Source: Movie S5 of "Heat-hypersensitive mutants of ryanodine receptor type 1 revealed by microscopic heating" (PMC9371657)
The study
The authors use a focused 1,455-nm infrared laser to warm cultured cells locally and briefly, and image calcium while doing so. They compare HEK293 cells expressing wild-type ryanodine receptor type 1 (RyR1, a calcium release channel) with cells expressing RyR1 mutants linked to malignant hyperthermia.

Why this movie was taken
It shows the wild-type RyR1 cells. They carry G-CEPIA1er, a calcium probe targeted to the lumen of the endoplasmic reticulum (ER), brighter when ER calcium is higher; probe brightness can also depend on temperature itself. Single panel, widefield fluorescence in pseudocolour (apparently black/blue low, red high; no colour key given). Base temperature 36°C; laser power 25.6 mW; heat pulse of 2 s, about 10°C in the analysed cells. The printed clock runs from -5.0 to 20.0 s, about 0.2 s per frame; zero is presumably the start of heating. The laser spot is not marked in the frames shown. Scale bar 20 µm.

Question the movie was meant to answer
Does the ER calcium signal change in these cells around a brief heat pulse, and if so, when and in which cells?

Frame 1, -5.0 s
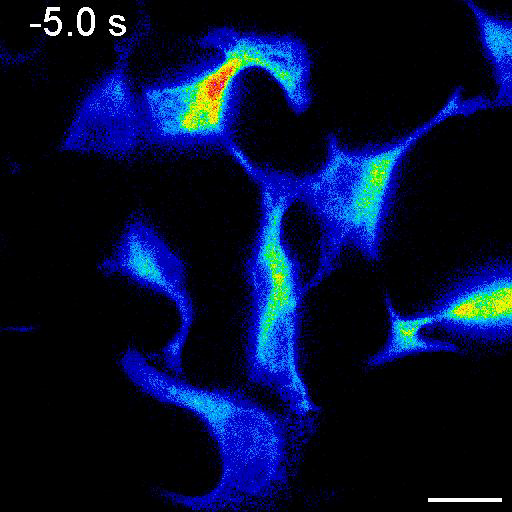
These HEK293 cells hold a large calcium store in their ER, kept far above cytosolic calcium by SERCA pumps that work against a constant leak. The wild-type RyR1 they express adds a regulated exit: in muscle, this channel releases stored calcium to trigger contraction, whereas here it sits in a cell without the muscle machinery that normally gates it. The experiment asks whether a brief warming from 36°C opens that exit enough to drain the store. A fall in G-CEPIA1er would suggest release, but warming can also dim the probe itself, so the timing of any fall and its recovery after the pulse will matter. Heat could also speed SERCA and favour refilling.

Five seconds before the presumed start of heating, the cells are unheated and their ER carries measurable probe signal throughout the spread cell bodies and into the thin processes, as expected for a network that extends through the cytoplasm. The signal is strongest in thick central parts and varies widely between neighbours. Because this is a single-wavelength widefield signal, those differences probably reflect probe expression, ER density and cell thickness as much as calcium, so each cell must serve as its own baseline. One frame cannot yet show whether that baseline is steady.

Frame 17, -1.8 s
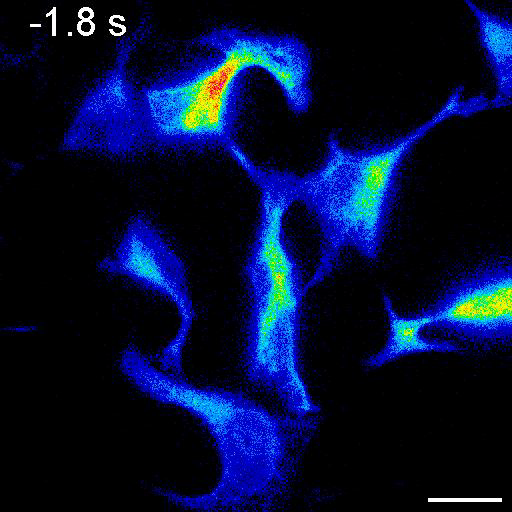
The unheated cells hold their ER calcium steady: over these 3.2 s, G-CEPIA1er shows no abrupt fall or rise in any cell, and the ranking from bright to dim neighbours stays the same. The only trend is a drift of about 1% shared by most cells, probably slight bleaching. Calcium leaving the ER through leak and any RyR1 openings is therefore probably matched by SERCA uptake, although a flat signal reports only this net balance and cannot show how large either flux is.

In other work at room temperature, HEK293 cells expressing wild-type RyR1 showed no spontaneous calcium oscillations over 8 min, but some did (9 of 42) in low caffeine (PMC4482644), so the channel can support release once sensitized. No drop appears here either, though the window is too short to rule out infrequent events. Each cell now has a usable baseline, and a large fall that begins with heating could not be put down to drift already under way.

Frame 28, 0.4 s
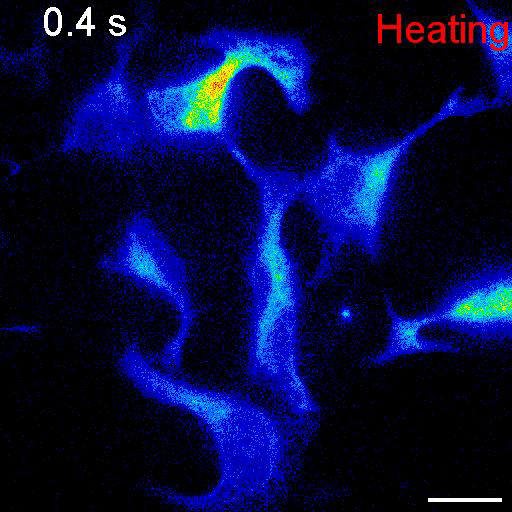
Heating dims the G-CEPIA1er signal in the cells almost at once. It holds steady through 0.0 s, is already lower at 0.2 s and falls further by 0.4 s, most in the small branched cell, the elongated central cell, its broad neighbour and the bright cell beyond the branched one, each down by roughly a quarter to a third. The large bright cell farther up and the cells on the far side of the central one dim only by about a tenth or less. A point of light has appeared in the cell-free gap among the most affected cells; it probably marks the laser focus, so the loss roughly follows the expected temperature gradient.

Such a fast, graded fall in every cell, without a spreading front inside any of them, is best explained by warming dimming the probe itself. Some RyR1 release could be hidden within it, and slight blurring of fine processes suggests that heating also shifts focus. The test comes after the pulse: thermal dimming should reverse as the cells cool, whereas a drained store should stay low until SERCA refills it.

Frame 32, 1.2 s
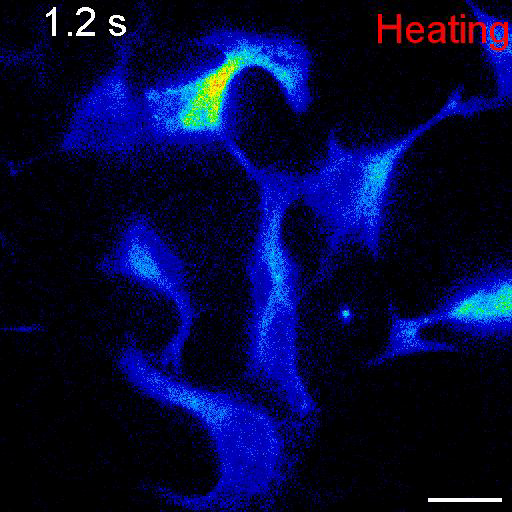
All the cells keep losing G-CEPIA1er signal as heating continues, but more slowly than at onset. From 0.4 to 1.2 s the fall creeps on frame by frame in the small branched cell, the elongated central cell, its broad neighbour and the cell beyond the branched one, each losing roughly a further 15 to 20% of what remained. The large bright cell and the cells on the far side of the central one lose nearly a tenth. The steady focus spot argues against a change in laser delivery.

Because distant, weakly warmed cells share this slow tail, it probably reflects temperature still climbing, with some focus change, more than calcium leaving particular stores. In neurons warmed with a similar 1,455-nm microheater, temperature stabilized within 2 s rather than instantly (PMC4645119). A modest net loss, with heat-opened RyR1 or faster leak outrunning SERCA, could still lie hidden in the cells nearest the focus. No cell shows an abrupt drop or travelling front, so there is no sign of regenerative release or an emptied store.

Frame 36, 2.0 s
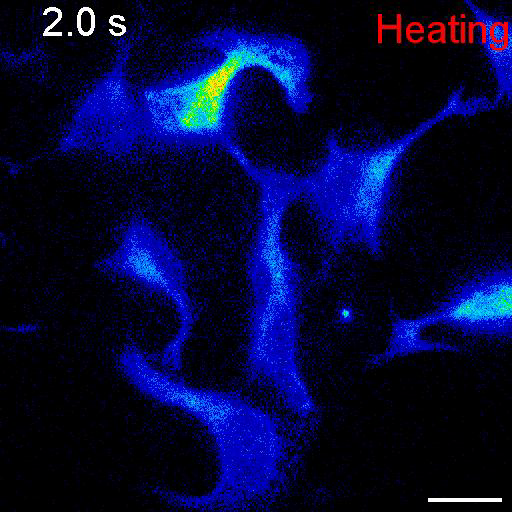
The warmed cells end the heat pulse with their ER stores still reporting calcium, while the small branched cell near the focus keeps losing G-CEPIA1er signal fastest. From 1.2 to 2.0 s it drops by roughly a further 15%, against about 6 to 8% in the elongated central cell, its broad neighbour and the bright cell beyond the branched one, and about 3% in the large bright cell and those on the far side. The general slowing fits probe dimming as temperature nears a plateau.

Two seconds of warming has brought no abrupt emptying in any cell. The extra loss in the branched cell could be an early net calcium loss, with RyR1 opening or leak outrunning a SERCA that is probably also sped up by warmth; but this cell sits close to the focus, so stronger local heating or defocus of a thin cell could do the same. Cooling will now help separate these: dimming should lift promptly, whereas depletion, or release that begins after the pulse, would leave the signal low.

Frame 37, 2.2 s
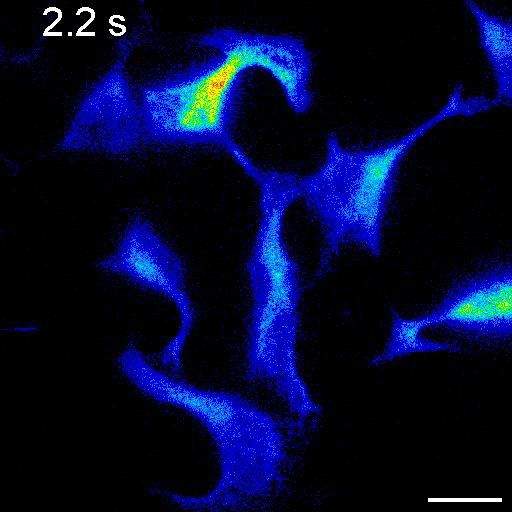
The warmed cells begin to regain G-CEPIA1er signal within about 0.2 s of the heat ending, so at least part of the dimming was not calcium leaving the ER. The signal rises along the whole elongated central cell at once, and in its broad neighbour, the small branched cell, the cell beyond it and the large bright cell, as the focus spot almost vanishes. SERCA refilling of a drained store normally takes seconds, so this jump fits the probe brightening as the cells start to cool.

The rebound is partial. The broad neighbour, the cell beyond the branched one and the large bright cell regain roughly a quarter to a third of what they had lost, but the central and branched cells, closest to the focus, only about a sixth. Cooling may simply be unfinished, or these two may have lost some calcium during the pulse.

Cell edges and thin processes also sharpen, and haze between cells clears, so restored focus contributes. No cell shows a new drop yet; the next seconds must show whether the signal settles at baseline or declines through delayed release.

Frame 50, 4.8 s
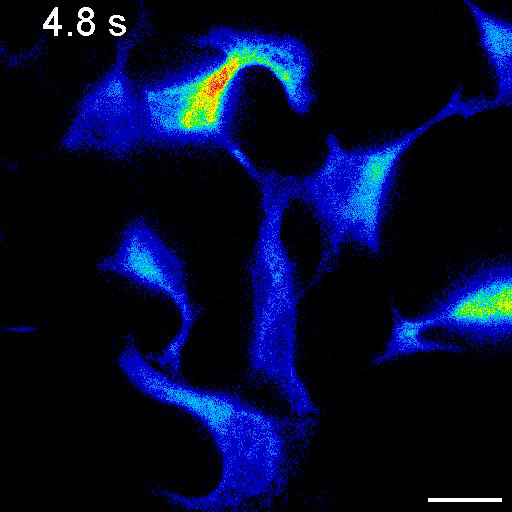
Three cells now lose ER calcium after the heat has ended, the first convincing release in this movie. Their G-CEPIA1er signal first rebounds, then turns down: the small branched cell from about 2.6 s, the elongated central cell from about 2.8 s and its broad neighbour from about 3.4 s. The central cell falls most, to about half its starting signal by 4.8 s, its middle leading its ends by a few tenths of a second. The branched cell reaches its low near 4 s and starts back up; the broad neighbour is still falling. Heat dimming cannot explain falls in cooling cells, and defocus or bleaching is unlikely because the large bright cell, the far cells and the cell beyond the branched one stay nearly level.

Calcium efflux, probably through RyR1 or IP3 receptors, now outruns SERCA in these cells. Cooling may unmask it, as SERCA slows while channels are still open; heat pulses release ER calcium through IP3 receptors in HeLa and WI-38 cells (PMC4645119). The nearer cells go first, so coincidence is unlikely, but the cell beyond the branched one dimmed as much as the broad neighbour without a comparable drop, so heating alone does not set the outcome.

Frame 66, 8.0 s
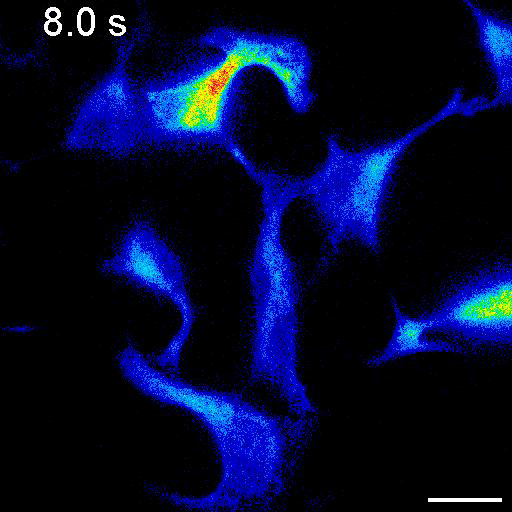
The cells that released calcium are now at different stages. The elongated central cell stops losing ER calcium and begins to refill: its G-CEPIA1er signal bottoms out near 5.8 s and creeps up by 8.0 s along the whole cell body, lower part included. The small branched cell, which released first, is already refilling and brightens clearly. The broad neighbour is still draining: its signal slides from about three quarters of its starting level to under two thirds, the bright band fading most, and slows only towards 8 s.

In the first two cells the balance has tipped back, with efflux subsiding and SERCA pumping calcium in over seconds. That pace contrasts with the rapid thermal rebound after heating, which supports reading the post-heat falls as calcium loss. Each store keeps part of its signal, so these are limited releases, and the broad neighbour's slower fall suggests a smaller excess of efflux over uptake. The thin process between it and the central cell dims in parallel. The large bright cell and the far cells hold nearly steady, so bleaching or a general focus change does not explain these opposite movements.

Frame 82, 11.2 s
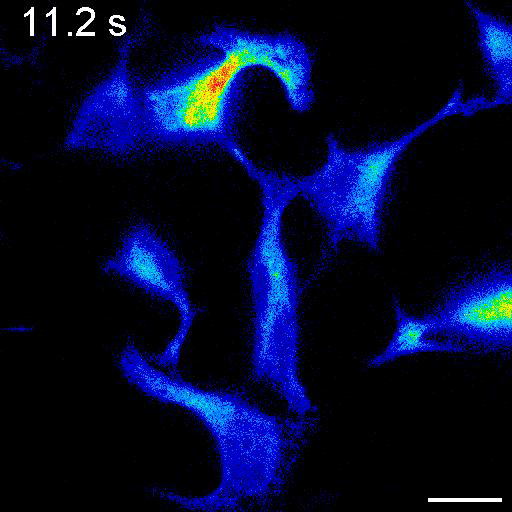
The elongated central cell keeps refilling its ER store, as SERCA uptake continues to outrun the leak and any channels still open. Its G-CEPIA1er signal climbs steadily from about half to about 60% of its starting level between 8.0 and 11.2 s, along the whole cell body and a little more in the upper and middle parts. A climb in this cell, while the large bright cell holds, makes focus drift a weak explanation and supports true calcium loss followed by reuptake. The slow pace fits pumping, with SERCA probably drawing on calcium left in the cytosol and some entering from outside.

The broad neighbour reaches the bottom of its own slower release: its signal stops falling near 9 s and turns up slightly by 11.2 s, so uptake now matches and begins to exceed efflux there too. The small branched cell, which released and recovered first, has nearly stopped gaining. The three cells thus turn round in the order in which they released. No cell shows a second drop, so the release has not become repetitive.

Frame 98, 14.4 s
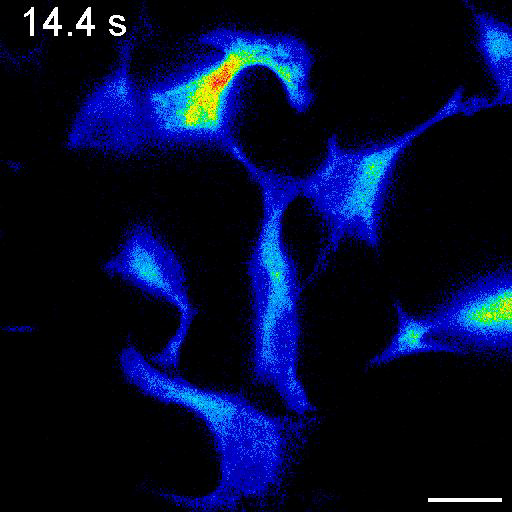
Two cells are now restoring their ER calcium together, with SERCA uptake outrunning release and leak in both. The elongated central cell's G-CEPIA1er signal rises from about 61 to 68% of its starting level between 11.2 and 14.4 s, by similar amounts in its upper and lower parts, and slightly more slowly than before. Net uptake probably tapers as the store refills and cytosolic calcium falls towards rest.

The broad neighbour has entered the same phase: its signal, still near its low at 11.2 s, climbs clearly along the bright band and through the rest of the cell, as expected for refilling after its post-heat release. The thin process between it and the central cell brightens over the same seconds, following these stores; some focus drift and slow cell movement may add to it.

The small branched cell, which recovered earlier, stays level, and the large bright cell and those on the far side change by no more than a percent or two. No cell releases again, so each release has so far been single and self-ending.

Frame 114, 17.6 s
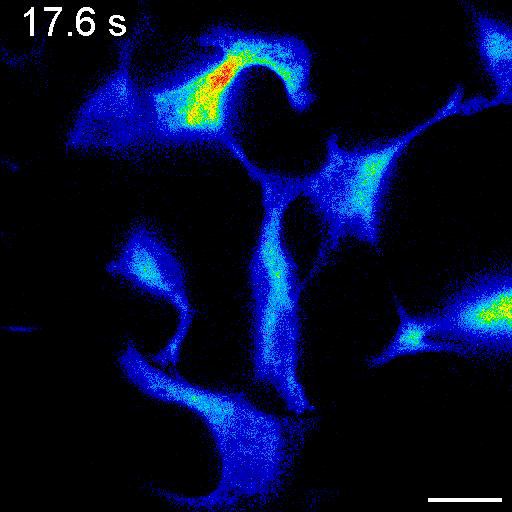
The elongated central cell is close to the end of its refill, with SERCA uptake now only slightly ahead of leak and any remaining channel opening. Its G-CEPIA1er signal gains just two to three percent of its starting level from 14.4 to 17.6 s, about a third of the gain over the previous 3.2 s, and similarly in its upper and lower parts. This flattening fits a refilling store whose net uptake tapers as it fills and cytosolic calcium returns towards rest. A near-steady signal shows balance, but not that the store has regained its full pre-release content; it is still well below where it began.

The broad neighbour follows the same course, rising by a similar small amount, so its store is also approaching balance. The small branched cell dims by two or three percent, too little to read as a new release because the cell is slowly moving. The large bright cell and the larger cell on the far side hold within about a percent. No cell releases calcium again, so recovery has not triggered a second event within this window.

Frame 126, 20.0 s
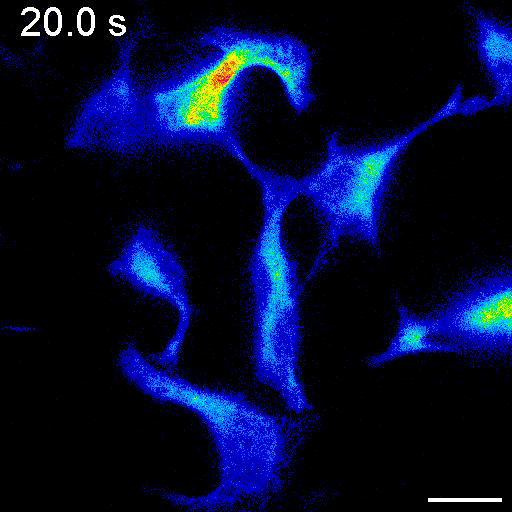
The cells end the recording with their ER calcium close to steady. From 17.6 to 20.0 s, G-CEPIA1er changes by about a percent or less in the elongated central cell, its broad neighbour, the small branched cell and the large bright cell. In the cells that had released calcium, SERCA uptake therefore probably now roughly matches leak and any remaining release. The plateau extends the tapering seen earlier, but a slow residual refill remains possible, and all three still report less than they did before heating.

No cell releases calcium again. Across the movie, heating brought a rapid, partly reversible dimming of every cell that probably reflects mainly the probe's temperature sensitivity. After the heat ended, the small branched cell, the elongated central cell and the broad neighbour each lost ER calcium in turn and then slowly recovered, while the more distant cells did not. Cooling probably tipped these warmed cells into limited release; three falls within about a second of each other make coincidence unlikely, but this movie does not show whether RyR1 or IP3 receptors carried them.

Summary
These HEK293 cells keep their ER full of calcium by balancing SERCA uptake against leak and channel opening, with RyR1 as an added exit. The stores held steady from -5.0 to 0.0 s. Heating then dimmed G-CEPIA1er in every cell from 0.2 s, most strongly near the probable laser focus, and the signal kept slipping until 2.0 s. It began to return within 0.2 s of the heat ending and peaked by about 2.4 to 3.2 s, so much of the dimming was probably the probe's temperature response, with some focus shift.

As they cooled, three cells lost ER calcium in turn: the small branched cell (falling from about 2.6 s, lowest near 4 s), the elongated central cell (from 2.8 s, lowest near 5.8 s) and the broad neighbour (from 3.4 s, lowest near 9 s). Each then refilled over seconds, probably through SERCA, and was levelling off at or before about 17.6 s, still below its starting signal. The large bright cell and the larger cell on the far side returned close to baseline without such a fall.

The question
Yes: the ER signal changes around the pulse, in two ways. Every cell dims during heating (0.2 to 2.0 s) and rebounds as it cools, which mainly reports temperature. A convincing calcium loss then follows in three warmed cells, starting about 0.6 to 1.4 s after heating ended, clear in the central cell at 4.8 s and in the broad neighbour at 8.0 s, with recovery visible at 11.2 and 20.0 s. The distant cells stay nearly level over the same seconds, which argues against bleaching or a general focus change. The branched and central cells also rebounded least before falling (to roughly 60 and 70% of baseline), which suggests but does not prove some loss during heating, because probe dimming could hide it. The timing ties the release to the pulse, but one field without RyR1-free cells cannot show whether heating or cooling was the trigger, or that RyR1 carried it.

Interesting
The three cells released in order of distance from the focus, roughly 15 to 20 µm for the first two and 33 µm for the broad neighbour, and the last fell most slowly. Stronger warming may bring earlier release, or calcium may pass from the central cell to the neighbour it touches. Confidence is high for the order and low for the cause. Heating each cell separately, and imaging cytosolic calcium in both, would separate these.

The bright cell beyond the branched one dimmed as much as the broad neighbour during heating but showed no comparable fall, only a slow decline that its movement at the edge of the field could explain. Release may need a threshold of RyR1 expression or store content. Confidence is moderate for the difference. Repeated pulses, RyR1-free cells and RyR1 or IP3 receptor blockers would test it.

Release came after heating rather than during it, or became visible only then. SERCA slowing on cooling while channels stay open could explain this, as could release already under way beneath the thermal dimming. Confidence is low to moderate. A calcium-insensitive ER reference probe, with cytosolic calcium imaged alongside, would decide.

